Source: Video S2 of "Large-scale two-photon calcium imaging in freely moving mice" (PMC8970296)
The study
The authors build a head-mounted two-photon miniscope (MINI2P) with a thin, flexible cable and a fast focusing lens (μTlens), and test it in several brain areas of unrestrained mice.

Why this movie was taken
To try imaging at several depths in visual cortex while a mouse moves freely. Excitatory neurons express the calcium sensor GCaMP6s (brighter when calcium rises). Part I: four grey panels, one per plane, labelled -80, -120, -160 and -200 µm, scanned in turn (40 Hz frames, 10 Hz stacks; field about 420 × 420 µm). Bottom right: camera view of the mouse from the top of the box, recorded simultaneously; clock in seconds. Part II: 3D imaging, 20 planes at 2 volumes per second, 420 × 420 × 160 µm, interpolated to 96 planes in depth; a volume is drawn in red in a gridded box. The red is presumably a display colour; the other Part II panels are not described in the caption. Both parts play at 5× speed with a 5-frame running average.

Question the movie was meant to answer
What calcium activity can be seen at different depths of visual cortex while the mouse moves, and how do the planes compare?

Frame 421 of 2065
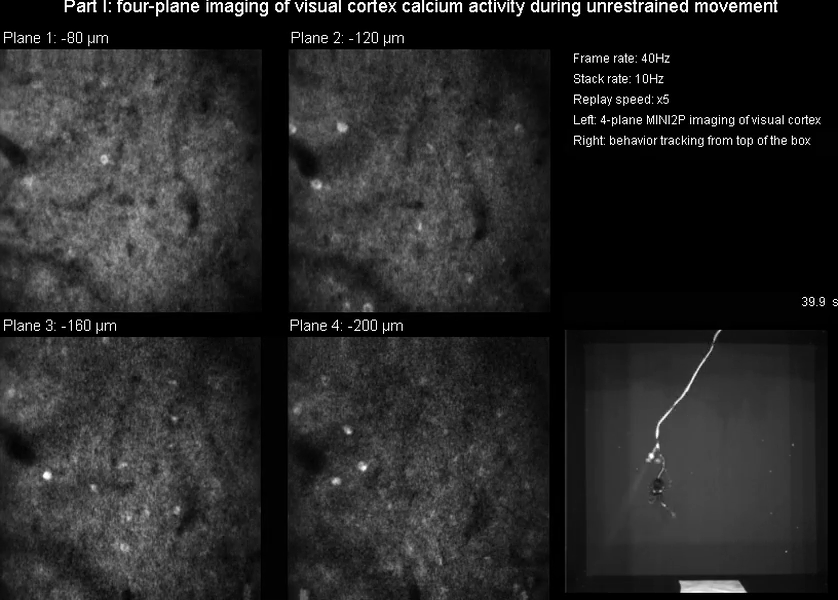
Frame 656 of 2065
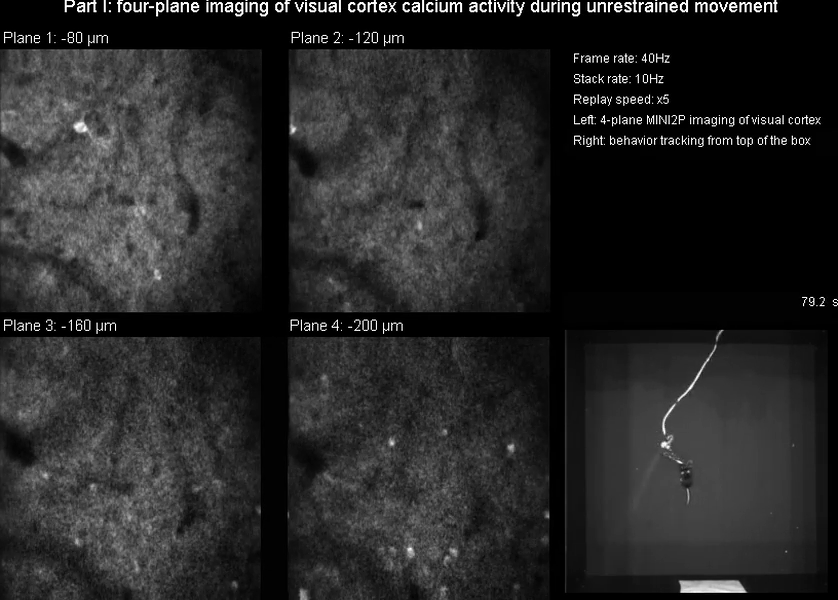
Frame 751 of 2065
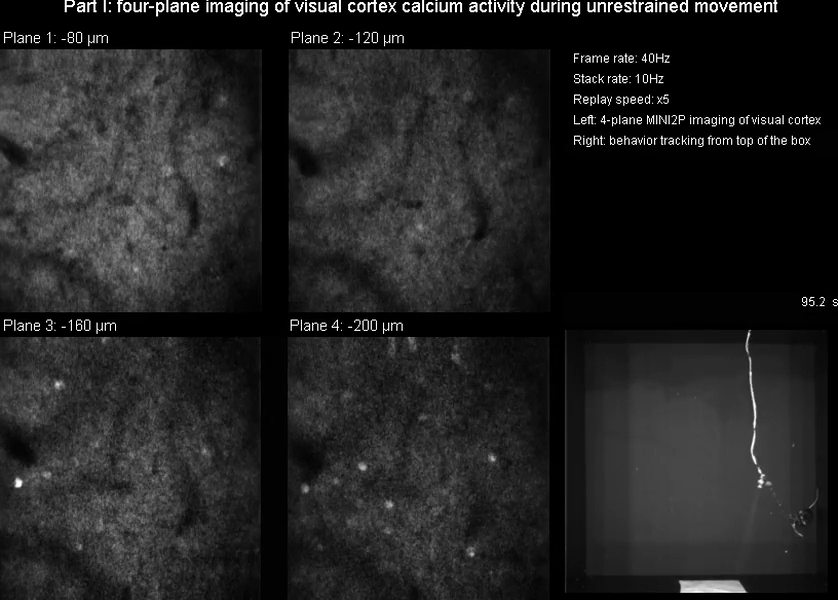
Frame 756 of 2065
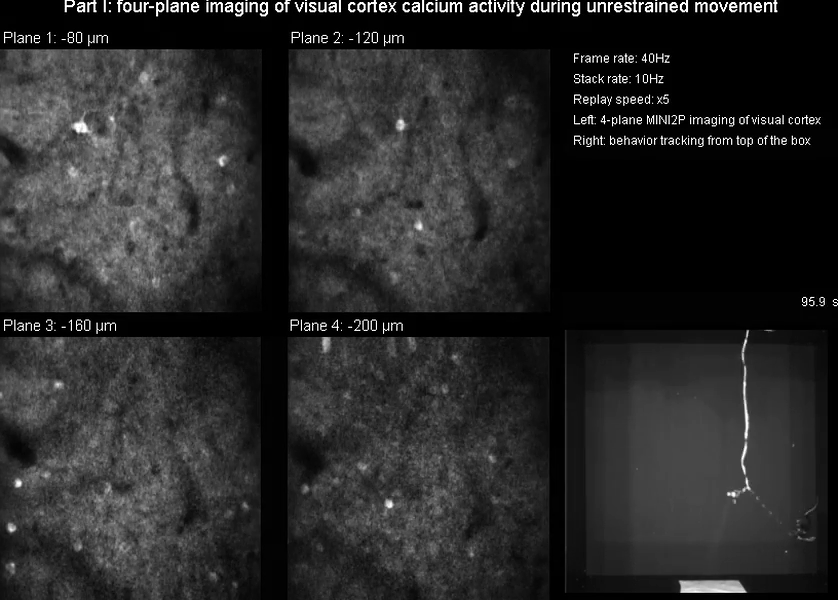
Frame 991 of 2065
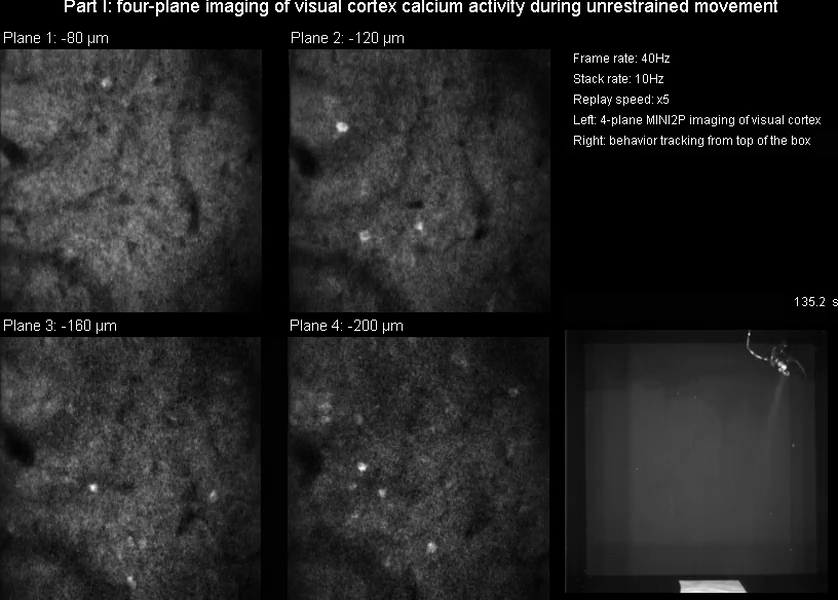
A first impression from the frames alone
The whole imaged column brightens and dims as one, by nearly the same fraction at every depth. Seen: the glow of all planes moves together (correlation 0.96 or more in the notes). It gains about a quarter within 0.7 s at 95.9 s while the mouse stays near one wall, falls to a trough at 98.6 s and peaks again near 128 s. Known: neuropil in mouse cortex follows arousal, and GCaMP6s can rise this fast. Inference: a shared cortical state is possible, but equal fractional change at four depths is also what a common gain factor gives, such as laser power, fibre bending or detector coupling. Faint extra cells lit at the same moments do not settle it, because gain lifts dim cells over threshold.

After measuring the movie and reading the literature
Cortex glow swings together at four depths
In one recording from a freely moving mouse the background glow of visual cortex rises and falls together, by nearly the same fraction, at four depths; more nerve cells light up when it is bright, so some of the swing is probably brain activity, but how much comes from tissue movement or the microscope could not be separated.

What would settle this cannot be run here: there is no calcium-independent label, laser-power trace or pupil record, and tracking the mouse failed. The cause of the swings therefore stays open in part.

The swings are real. In one recording from one mouse, all four planes brighten and dim together (correlation 0.96 or more) with variation of 5.7-6.5%. At 95.9 s every plane gains 22-26% in 0.7 s; 98.6 s is a trough and 127.9 s a peak. They are the extremes of swings present throughout.

The first reader held that newly lit cells cannot separate brain from gain. Dividing each spot's contrast by its local mean removes a common gain. So counted, active sites still follow the glow: rho 0.53 over 356 sites, largest shifted control 0.25. It stays at 0.42 after removing lateral motion, is positive in 8 of 8 held-out tests, and holds between each plane's cells and the other planes' glow in 4 of 4 cases; dark sites show nothing. A gain unrelated to neurons cannot do this.

Much speaks for caution. Sub-pixel image shifts account for 39% of the glow's variance. Only 81 of 356 sites rise with glow and 39 fall, where 8.9 each are expected by chance. Cell contrasts do not predict glow size. Pixels scale almost in proportion to their brightness, as one gain would give; vessels are mixed. In Video S1 visual cortex the link to cells depends on threshold and its dark control also rises; MEC and CA1 show none; in Video S3 it is positive in only 14 of 25 fields. Steeper rises than falls looked like a calcium sensor, but CA1 shows similar asymmetry without the link. Noise scaling argues against detector gain but is compromised by compression.

My reading: some neural signal is very likely (about 0.85); that it is the main source is only somewhat favoured (about 0.55), with light-delivery gain (0.25) and movement (0.15) behind. A movement that both excites neurons and alters brightness would fit everything. Arousal is untested.

The paper uses this recording for cell yield (Figure 3F) and lists only set power per plane; no such glow is plotted in what I read. The nearest opened result is neuropil coherent over at least 200 µm in mouse V1 (PMC5519560); a later multiplane study subtracts global background (PMC13345954). What is left as new is the four-depth, freely moving setting, and that is modest.

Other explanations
1) Common excitation or collection gain (fibre propagation, coupling, shifting immersion) as main source: about 0.25. For: equal fractions at all depths; near-proportional slopes; the paper notes a double pulse in the fibre that lowers two-photon yield; brightness fluctuation from shifting immersion in another head-mounted microscope (PMC10089923). Against: a gain independent of neurons cannot raise the contrast-normalised count. Vessels mixed: plane 4 lumen log slope 0.51 [0.39,0.63], plane 2 right vessel 0.51 [0.30,0.74] and plane 4 right vessel 0.70 [0.55,0.84] scale less than tissue, but plane 3 bottom vessel is 0.98, plane 1 lumen 0.80 equals its corner 0.81, and plane 4 top corner is 0.69. A movement that drives both neurons and light delivery fits everything.
2) Brain or head movement, including axial shift, as main source: about 0.15. For: 39% of variance goes with sub-pixel lateral shift. Against: mean brightness is not monotonic in depth (69, 50, 53, 43), so one axial shift should not give equal fractions; coupling to cells survives lateral correction. Axial shift itself was not measured. Shift may also simply accompany behaviour that drives neurons.
3) Detector or display scaling: about 0.03; noise exponents below 2, border nearly constant.
4) Light leak: about 0.02; would add equal absolute amounts.
5) Haemodynamic absorption: small; +22-26% in 0.7 s is too fast and large (established knowledge; not tested).

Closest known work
Nearest opened: PMC5519560, mouse V1 layer 2/3, OGB and GCaMP6s: stimulus-independent neuropil modulation highly coherent over at least 200 µm, much stronger than cell-to-cell correlation. Same: coherent field-wide neuropil loosely tied to cells. Left as new: four near-simultaneous depths over 120 µm in one freely moving mouse, with unresolved instrument and movement share.
PMC13345954 (opened): multiplane imaging in freely moving mice; subtracts a frame-wise global background to remove 'global image brightness variations'. In the passages read, no common glow is reported as a result.
PMC10089923 (opened): head-mounted three-photon; brightness fluctuation from shifting immersion is treated as artefact.
Seen in search only: PMC5970169, PMC10238096 and PMC5883328.

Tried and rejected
Behaviour: an image-difference index gave |rho| within 0.05 at all lags, but the index was not validated; tracking failed visually and crashed, so behaviour is untested. Vessels: matched-brightness R 0.72-0.99 vs 0.99-1.29 elsewhere, then mixed with block bootstrap. Predicting glow size from cell contrasts failed. Rise/fall asymmetry dropped as evidence because CA1 shows it too. CA1's small swing (2.0%) dropped as a bound on instrument gain: Methods S1 lists AAV-GCaMP7 and a scope with a different scan lens. S3 vessel slopes unusable (-1.3 to 1.3). A first MEC run included one blank frame, repeated without it.

